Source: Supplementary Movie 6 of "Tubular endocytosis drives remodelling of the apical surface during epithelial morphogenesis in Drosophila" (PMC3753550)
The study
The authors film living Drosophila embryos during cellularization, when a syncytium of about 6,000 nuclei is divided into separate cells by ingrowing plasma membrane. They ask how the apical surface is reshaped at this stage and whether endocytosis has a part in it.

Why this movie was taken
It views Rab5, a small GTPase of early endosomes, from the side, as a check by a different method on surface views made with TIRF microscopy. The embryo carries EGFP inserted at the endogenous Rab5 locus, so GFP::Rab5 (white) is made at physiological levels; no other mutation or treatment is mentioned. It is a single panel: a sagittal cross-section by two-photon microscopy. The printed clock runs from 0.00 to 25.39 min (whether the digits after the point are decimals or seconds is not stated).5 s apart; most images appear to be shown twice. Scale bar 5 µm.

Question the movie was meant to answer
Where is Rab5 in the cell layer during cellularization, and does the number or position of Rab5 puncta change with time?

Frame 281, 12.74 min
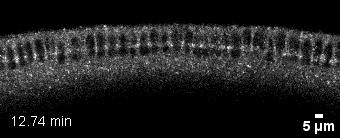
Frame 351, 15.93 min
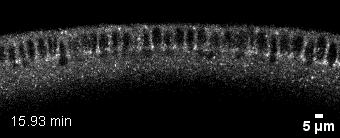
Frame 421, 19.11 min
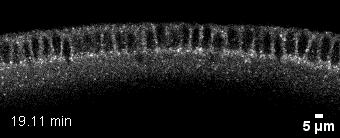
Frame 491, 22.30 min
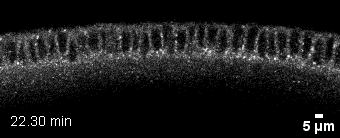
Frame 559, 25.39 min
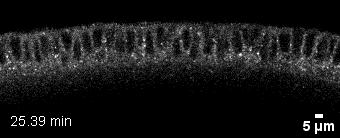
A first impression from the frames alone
Rab5 puncta move almost only inward along the sides of the nuclei. From the earlier frame-by-frame notes: nearly all long runs go basally, typically at 1-2 µm/min and some at 3-4 µm/min, and one covers about 6 µm in under a minute and a half. The contact sheets show bright puncta on the lateral streaks but are too coarse to confirm direction. The fastest runs outpace the descending clumped row (0.6-0.7 µm/min), so the puncta are not simply part of it. Inference: early endosomes could carry apical membrane toward the growing furrow. Plus-end transport or lateral membrane flow could each produce this bias.

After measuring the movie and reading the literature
Endosomes travel mainly inward past the nuclei
In the two fly embryos filmed, early endosomes beside the nuclei run mostly inward from the outer surface and seldom outward (44 against 1 long tracks in the sharper movie), faster than the cell layer itself moves, which the source paper already reports in outline.

What cannot be tested comes first: no movie here blocks microtubules or motors or marks the lateral membrane, so the cause of the motion is inferred. Its direction is measured.

As the embryo's surface layer is divided into cells, early endosomes marked by Rab5 form near the outer surface. The first reader noted that they then move almost only inward beside the nuclei. In this movie I straightened the layer against its apical surface and compared inward with outward motion. Inward motion scored up to 2.8-fold higher, and shuffling the frames removed the difference. A run detector found 136 inward and 25 outward runs at a middle setting, with shuffled frames giving 7 and 4; planted spots were recovered well in both directions. The bias falls to 75:30 in the last window, so 'almost only' is too strong there.

Supplementary Movie 7, from another embryo, tag and microscope, is sharper. Of 45 tracks longer than 3 µm, 44 go inward; stricter thresholds give 31:0 and 20:0, and reversing time reverses the count. Two results limit this. Planted outward spots were matched less often than inward ones (8/20 against 14/20), which could change the ratio to roughly 25:1; and only 10 of the 44 tracks were first seen apically, so many are partial runs. Below the nuclei motion is mixed, 28:13.

The reader's speeds were low. Strong runs have a median near 7 µm/min here and 24 µm/min in Movie 7, a difference I cannot explain; both far exceed the bright row's 0.5-0.7 µm/min. That gap, the single moving spots and the still field speak against section drift and membrane flow. Active transport along microtubules, whose plus ends point basally at this stage, fits best. Loss of the kinesin Klp98A strands Rab5 endosomes apically in the wing disc, a lead rather than evidence here.

The source paper already reports the main part. It states that apical Rab5 endosomes travel basally about 15 µm to the base of the nuclei and plots them in Fig. 4. It argues against the idea that they feed the furrow, because travel does not lengthen as the furrow advances. Its tracks had to start within 5 µm of the surface, so it did not ask how rare outward runs are. That count, in two embryos, and the speeds are the only addition. Return traffic in carriers without Rab5 would be invisible. The finding is real and mostly already known.

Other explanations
Lateral membrane flow (about 6%): also inward, and membrane speed itself was not measured. Against: spots move singly at about 4-37 µm/min beside a row moving 0.5-0.7 µm/min.
Section drift along tilted streaks (about 2%): against: over 27 s the field shifts 0 px in depth and at most 1 px sideways, and the ratio is alike on left, middle and right (43:10, 39:8, 54:7), although the embryo curves oppositely at its ends.
Tissue descent or streaming (about 5%): for: the below-row zone is also inward-biased (up to 1.51; 28:13 in Movie 7). Against: the speed gap, and spots that sit still apically while others run.
Noise or detector bias (about 1%): against: shuffled and time-reversed controls and planted spots, with the unequal matched recovery in Movie 7 noted above.
Dynein on oppositely oriented microtubules (about 6%): not tested; known polarity speaks against it.

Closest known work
Nearest: PMC3753550 (source, opened): same tissue, marker, movies and basal descent; it selects apical-origin tracks and does not count outward runs. Left as new: only the outward count and the speed.
PMC7438014 (passages read): in wing disc, loss of kinesin-3 Klp98A accumulates Rab5, Hrs and Rab7 endosomes apically and reduces them basally; same direction, different tissue.
PMC10445802 (passages read): in syncytial embryos Rab39 and Golgi compartments need microtubules and Klp98A, peak 0.7 µm/s; similar order of speed to Movie 7, different compartment and earlier stage.
PMC5511145 (listed only): apico-basal mitochondrial movement along microtubules in the blastoderm.

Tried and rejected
A temporally smoothed velocity spectrum limited to 5 µm/min peaked at its edge and was repeated unsmoothed to 40 µm/min. Two scripts returned nothing. A filter-peak count in Movie 7 gave 209:47, its outward peaks at a median of 4 µm/min, the slowest speed tested, as nearly still spots would give; linked tracks were used instead, but that higher outward count is on record. Cargo movies 8 and 9 show a few inward streaks, too few to count. A lectin literature search gave nothing useful.

